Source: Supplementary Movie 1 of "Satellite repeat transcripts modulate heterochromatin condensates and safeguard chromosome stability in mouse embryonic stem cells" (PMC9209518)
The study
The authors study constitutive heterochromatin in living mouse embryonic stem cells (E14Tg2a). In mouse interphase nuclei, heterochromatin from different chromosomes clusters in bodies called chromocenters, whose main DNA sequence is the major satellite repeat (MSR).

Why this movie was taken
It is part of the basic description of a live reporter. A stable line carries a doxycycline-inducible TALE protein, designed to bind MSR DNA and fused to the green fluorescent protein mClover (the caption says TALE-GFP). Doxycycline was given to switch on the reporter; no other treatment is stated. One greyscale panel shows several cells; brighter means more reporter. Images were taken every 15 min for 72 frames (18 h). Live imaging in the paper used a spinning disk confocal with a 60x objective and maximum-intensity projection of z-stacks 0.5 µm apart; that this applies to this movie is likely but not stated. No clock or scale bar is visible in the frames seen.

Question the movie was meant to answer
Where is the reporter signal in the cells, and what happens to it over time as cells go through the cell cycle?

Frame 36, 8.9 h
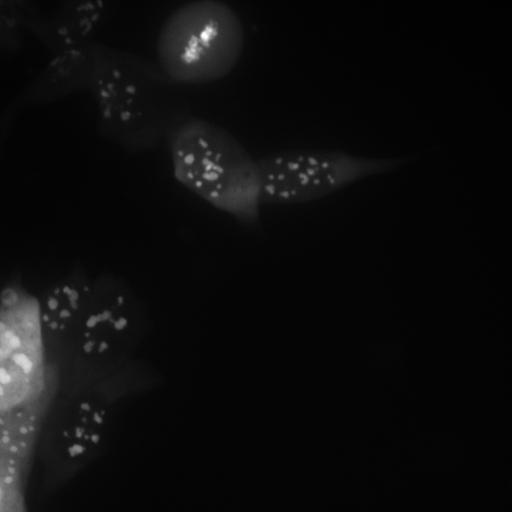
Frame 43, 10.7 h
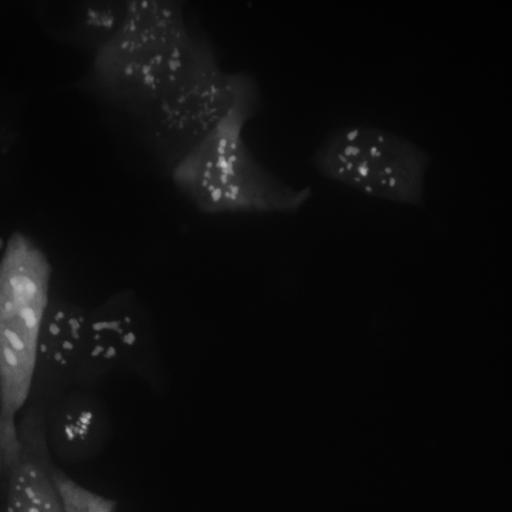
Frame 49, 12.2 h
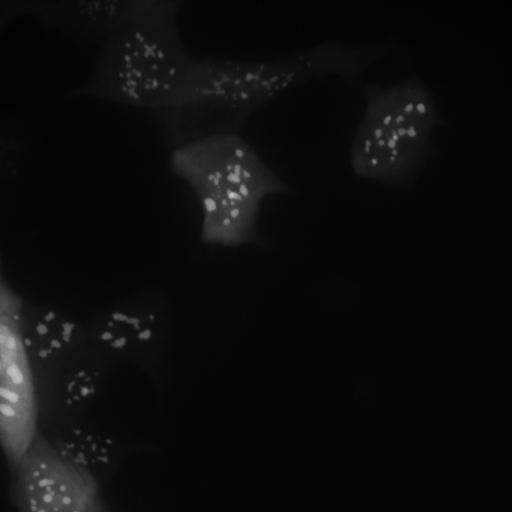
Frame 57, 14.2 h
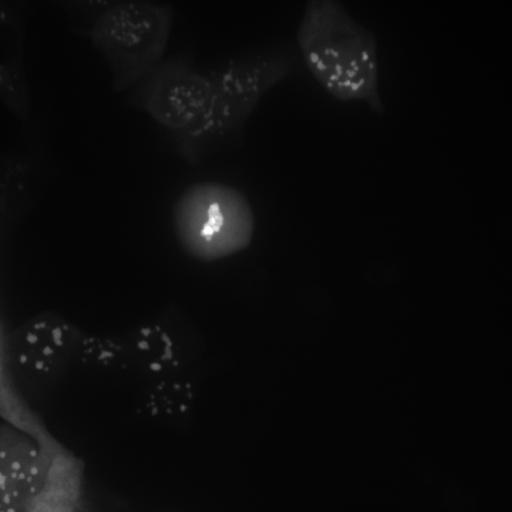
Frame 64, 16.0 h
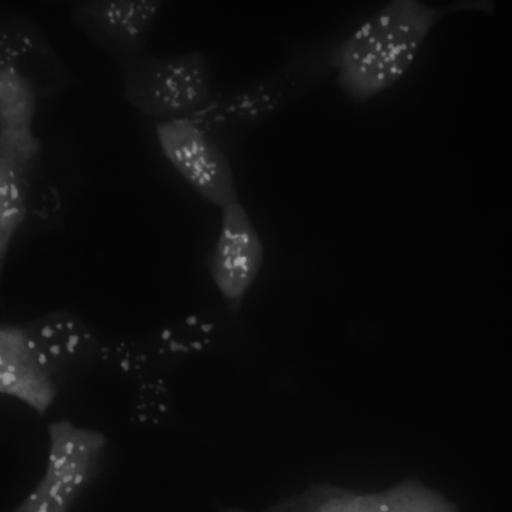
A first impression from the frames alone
Lead time of chromocenter break-up before metaphase differs between cells and may be shorter in bright reporter cells. Frames: the isolated cell's coarse bodies give way to many small foci over about 2 h before its plate, and the dimmer upper colony cell disperses more than 1 h before its plate. The bright central cell and curved cell disperse within roughly 0.5-1 h. The very bright left-hand cell still has coarse separate foci at 1.5-1.8 h and is in telophase at 2.3 h. The upper-right cell, also fairly bright, was already more dispersed about 1 h before its plate and weakens a strict trend. Known: chromocenters dissociate at mitosis, and pericentromeric H3S10 phosphorylation by Aurora B begins in late G2. Inference: release may begin in G2 rather than at visible condensation, and multivalent or abundant TALE could hold clusters together longer. The sample is very small, and brightness also affects how many foci can be resolved.

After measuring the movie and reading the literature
Satellite clusters break up before division, unevenly timed
In this one movie of mouse stem cells, clumps of repeat DNA clearly break into smaller spots more than an hour before the chromosomes line up in two of seven cells and apparently much later in others, but seven cells do not show that brighter reporter cells break up later, and one of the dimmest is among the latest.

What could not be tested comes first: there are no 3D stacks, no cell-cycle marker, no clock, and no second movie with a run-up to metaphase. The cause of break-up is therefore untested, and everything below concerns seven cells in one movie.

Mouse chromosomes gather their satellite DNA into chromocenters that must separate before chromosomes align. The first reader saw this happen at different times before metaphase and suggested that more reporter delays it.

Early break-up is clear in two of the four cells that can be tracked for hours. In the isolated cell about seven large bodies become strings of foci from 1.25 h or more before the plate; in the upper colony cell about 11 foci become 23 from 1.25-1.5 h. Both rises hold at nine of nine detector settings, and foci also become denser per area, so spreading is not all of it. Other shape measures did not show the rise well.

The other two long tracks are weaker. The upper-right cell gains foci from 1.5-2.25 h before, but mostly as its nucleus spreads. The central bright cell looks looser in its last 45 min, but the count detects this at only four of nine settings and density does not rise.

The link to reporter level is not supported, though not excluded. The rank correlation is -0.43 with exact p about 0.3 (n=7). It almost vanishes without one saturating, overlapped cell, and strengthens to -0.75 (p 0.11) without a dim cell that the reader did not list. That dim cell has a few coarse clumps 0.5 h before its plate, is fragmented at 0.25 h, then on the plate; its last link is a long jump. A bright cell at the lower edge also looks coarse until late, which would favour the dose idea. Added haze hardly changes counts, though stronger blur does.

The paper's Supplementary Fig. 1a shows one dim cell still mainly coarse 30-60 min before its plate, against the dose idea; its doxycycline control finds no interphase change. No lead time was found in the passages read.

I favour ordinary late-G2/prophase unclustering, with timing spread from starting clustering, nuclear shape and the cells' own pace; the phase is inferred. The nearest paper I opened tracks a similar reporter through the ES cell cycle and notes loss of HP1 binding in G2; H3S10 phosphorylation at HP1 foci in human G2 offers a trigger. Only the range of lead times may be unmeasured.

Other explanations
1. Abundant TALE holds clusters together (first reader). For: negative rho; brightest cell coarse by eye one frame before late mitosis; the upper-right cell's early onset, which argued against it, is weakened by the area check. Against: p about 0.3, rho -0.09 without the brightest cell; the dim left cell is late; Supplementary Fig. 1b,c finds no difference in interphase chromocenter number (p=0.29) or diameter (p=0.22) with doxycycline, though this does not test prophase. About 10%.
2. Spreading, rotation or flattening produces the apparent rise. For: hull grows in all four long tracks; upper-right and central density stays near baseline. Against: isolated and upper density rises, and bodies in the isolated cell visibly split. Likely a large part in the upper-right cell; about 10% as the main cause in isolated and upper.
3. Haze and saturation hide foci in bright cells. For: the brightest cell saturates in frames 10-11. Against: added haze changes counts by at most 1; stronger blur does remove foci. About 5% as main cause.
4. Uneven frame timing. The left cell goes from unrounded to two round cells in one step; no clock, cannot be checked. Low.

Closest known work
PMC3973286 (opened, passages read), the nearest: GFP-msTALE in mouse ES cells through the cell cycle. Same cell type and target; reports that HP1 alpha/beta binding at chromocenters is lost in G2 (citing earlier work), and that its TALE leaves chromosomes in mid to late prophase, with residual binding at higher expression. Differs: no foci count or lead time in the passages read.
PMC5852645 (opened, passages read): in human cells H3S10ph appears in HP1 foci in G2, well before H3T3ph; proposed to release HP1. Mechanism only; no mouse chromocenter timing in the passages read.
PMC9209518 (source, opened): Supplementary Fig. 1a as above.
PMC6504890 (not opened, abstract only): marked chromosome regions in human cells; sister resolution, not unclustering.
PMC8263065 (not opened, abstract only): clustering in Dnmt1-KO ES cells.
What is left as new: only the cell-to-cell range of lead time in a handful of cells. I found no paper in these searches measuring it or its dependence on reporter dose; older centromere-clustering papers outside the open collection were not checked.

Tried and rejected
Connected components, effective number of bodies and largest-body fraction were too sensitive to touching foci to time onset and did not show the rise clearly, e.g. isolated cell effective number 3.8 at frame 36 and 2.9 at frame 42. LoG counts are therefore the only measure that supports early onset in that cell. Automatic tracks of the upper nucleus at frames 23-34 (M5) and of the curved nucleus before frame 12 jumped to neighbours and were not used. The 8.6 h mitosis was dropped because two nuclei overlap at frames 31-33. The bottom bright cell (plate 69) is cut by the frame edge; it looks coarse at 67-68, which would favour the dose idea. Plate-stage sums for upper and upper-right cells missed the cell. The upper-right cell as a firm counterexample was withdrawn after the area check.

